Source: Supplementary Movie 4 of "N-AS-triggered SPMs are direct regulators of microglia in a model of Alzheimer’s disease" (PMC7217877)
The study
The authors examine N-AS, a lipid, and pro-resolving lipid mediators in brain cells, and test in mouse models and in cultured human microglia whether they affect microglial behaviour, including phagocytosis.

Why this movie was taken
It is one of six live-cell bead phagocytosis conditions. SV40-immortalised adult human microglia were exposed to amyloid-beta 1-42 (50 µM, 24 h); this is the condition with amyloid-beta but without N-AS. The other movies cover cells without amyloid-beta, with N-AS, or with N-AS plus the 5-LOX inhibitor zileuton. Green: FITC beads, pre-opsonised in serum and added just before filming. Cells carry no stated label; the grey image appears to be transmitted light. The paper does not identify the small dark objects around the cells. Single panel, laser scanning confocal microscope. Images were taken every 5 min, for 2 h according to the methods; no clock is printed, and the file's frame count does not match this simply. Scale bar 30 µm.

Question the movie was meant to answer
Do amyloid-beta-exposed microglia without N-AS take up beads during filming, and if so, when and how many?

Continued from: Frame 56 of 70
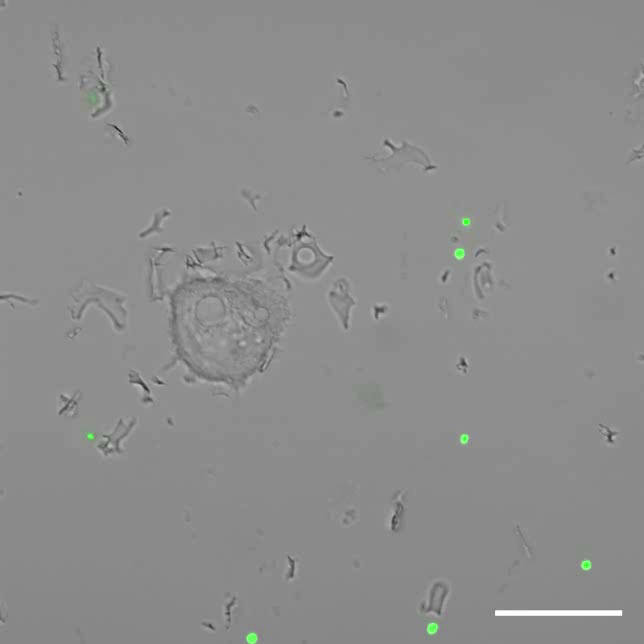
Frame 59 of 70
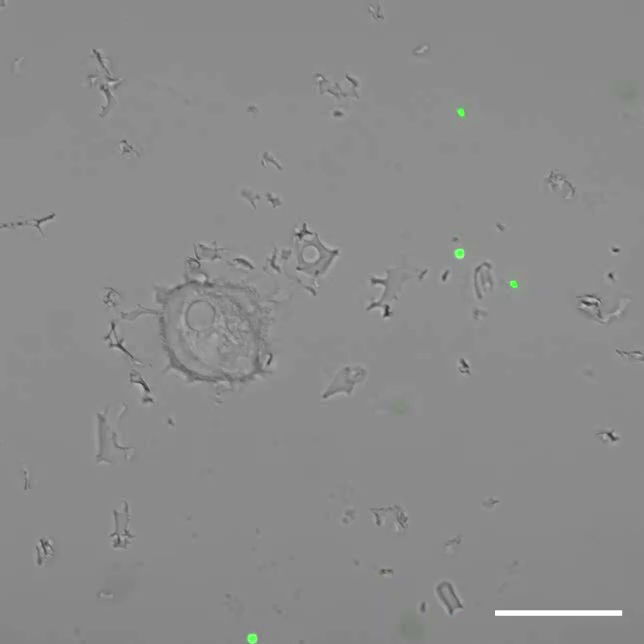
The microglial cell continues its slow crawl away from the vacuolated body and now seems to reach out in front, but it still contains no FITC signal. Relative to the fixed bead, its left margin and nucleus-like outline both advance about 2–3 µm while the right side withdraws about 4 µm. The front therefore protrudes again as the rear retracts. Faint lines left between the retreating upper right edge and the vacuolated body could be retraction fibres.

A thin process about 9 µm long, forked near its tip, now projects from the left margin toward non-fluorescent fragments. Actin-driven probing would explain it, but a drifting fragment stuck to the membrane could look the same. No fragment is visibly engulfed.

The crawling brings no bead closer: the lower-left bead has gone, probably by drift, and even the nearest blurred one is over 30 µm away. The vacuole is no longer distinct, perhaps through focus. Frames 58 and 59 match, probably another duplicate.

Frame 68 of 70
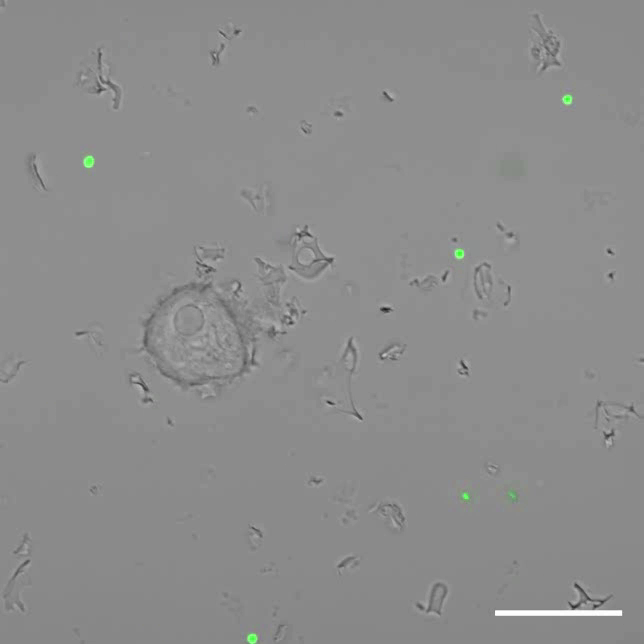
The microglial cell pauses and then resumes crawling away from the vacuolated body, and two frames from the end it still contains no FITC signal. Relative to the fixed bead, its left margin and nucleus-like outline stay within about 1 µm until about frame 63, so the crawl stops for roughly the first half of the interval. The left margin then advances about 3–4 µm by the end, and the outline moves about 3 µm in the last few frames. A short pointed process appears on the leading side in frame 66, and the right-hand fringe withdraws roughly 5–6 µm over the same last frames. Protrusion in front together with actomyosin-driven rear release would explain this. The cell tapers toward its upper edge, and pale material beside the retreating rear could be membrane left behind or settled fragments.

The forked process soon disappears along with nearby debris, making an attached, drifting fragment more likely than I allowed. The vacuole returns and fades again without FITC, which supports a focus effect.

Beads pass within about 8–15 µm, some touching loose fragments, and a faint blur comes nearer the lower left edge, but all leave without a cup forming. The cell is motile, yet its movement does not track beads or secure one.

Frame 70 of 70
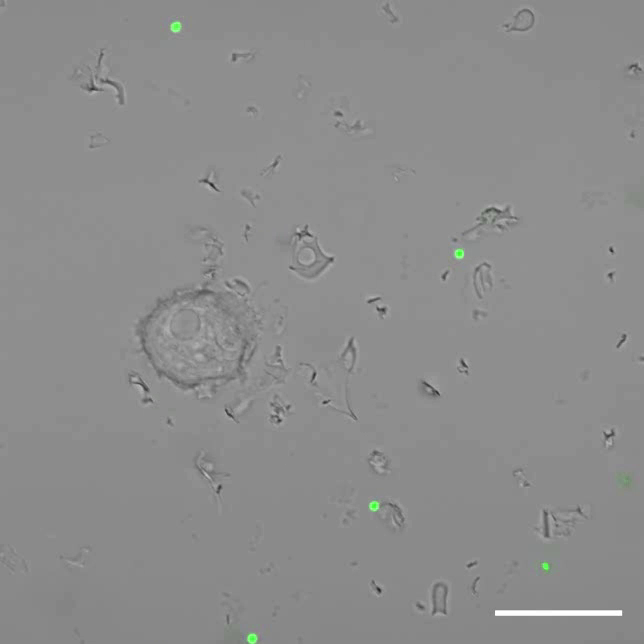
The microglial cell ends the movie without taking up a bead: its cytoplasm contains no FITC signal, and the nearest sharp bead, touching a fixed fragment, lies over 40 µm away. In this last interval the cell partly re-spreads at its rear. Its tapered upper edge flattens and its upper right side broadens by about 4–5 µm with a spiky fringe, while the left margin and nucleus-like outline move only about 1 µm. Renewed actin-driven spreading, or cytoplasm refilling membrane that stayed attached, would explain this. The pale material I called possibly left behind was therefore probably still part of the cell, at least partly, and the last rear release was reversible. A curved, non-fluorescent fragment now touches the upper margin without visible engulfment.

Overall, this cell changed shape and crawled but secured none of the beads that came near. That fits weak phagocytic uptake, but drift kept contacts few and brief, and one cell without its comparison conditions cannot show that amyloid-beta caused the failure.

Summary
A microglial cell engulfs opsonised targets in steps: contact, receptor binding, an actin-driven cup, closure and inward transport. This cell showed the motile machinery but never a cup. No clock is printed. The 70 frames hold 42 distinct images, with repeats in a regular pattern; at the stated 5 min spacing they would span about 3.4 h, not 2 h, so I give frames. In frames 1–15 it was an oval of about 35 by 20 µm that reshaped its edges and sent out a pale sheet and a short process on the left side, probably by actin assembly. By frames 21–26 it had shortened, drawing in its margins. Between frames 31 and 33 it lost its tapered right end, probably through adhesion release under actomyosin tension, and rounded up while staying attached. Its left margin began to advance with that release. It had gained about 6 µm by frame 46, crawled faster left and downward to frame 58, paused until about frame 63, then moved on. By frame 70 the left margin had advanced about 20 µm and the body had shifted roughly 25 µm, relative to a stuck bead. Loose beads and fragments meanwhile drifted past, and its direction followed no bead.

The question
This cell took up no beads, so there is no uptake time to give. For this cell the answer is fairly clear: across the distinct images no sharp FITC signal became enclosed or travelled with it. Faint FITC overlay it only around frames 30 and 48, each time gone soon after, as expected for beads passing above. The closest approaches were faint signals 3–4 µm above its upper margin (frames 5 and 26), a bead about 4 µm from its left margin (frame 40) and one contact with the right fringe (frames 41–42). The companion movies show what capture looks like. With amyloid-beta plus N-AS, one bead stayed with the cell from the first image. With zileuton added as well, one stayed from about frame 13. With N-AS but no amyloid-beta, two stayed. The cell given neither amyloid-beta nor N-AS also kept no bead, so this failure cannot be assigned to amyloid-beta. For the condition the answer is only partial: one cell per movie, few contacts here, and drift limiting them. The form of amyloid-beta may also matter: in BV-2 microglia, fibrils raised bead uptake while oligomers gave only a slight, brief rise and blunted the response to fibrils (PMC3149591).

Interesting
First, the nucleus-like outline moved from the rear half of the cell to the front half, closing its distance to the left margin from about 22 to 11 µm between frames 1 and 70. This could mean internal reorganisation accompanying polarisation. I am confident of the shift, but not that it is the nucleus: the disc is about 7 µm wide, smooth and featureless, and turned from pale to dark when the cell rounded, so a large vacuole fits at least as well. A nuclear dye with labelled microtubules and actin would test it.

Second, sustained advance of the left margin began with loss of the tapered right end. Rear release may have broken the cell's symmetry and allowed movement. In Dictyostelium, myosin-driven rear retraction can start migration away from a repellent (PMC5863766). The order here does not prove cause. My confidence is moderate to low. Imaging myosin and focal adhesions, with and without a ROCK or myosin inhibitor, in many cells would help.

Third, non-fluorescent fragments lingered at the upper margin (frames 55 and 70) without visible engulfment. Such fragments are abundant in all three amyloid-beta movies and nearly absent from the three without it, so they are linked to the treatment, as aggregates or as remnants of damaged cells. Binding might be separable from ingestion, or debris might simply lodge there. My confidence is low. Labelled amyloid-beta, a membrane dye, z-stacks and gentle washing could distinguish these.

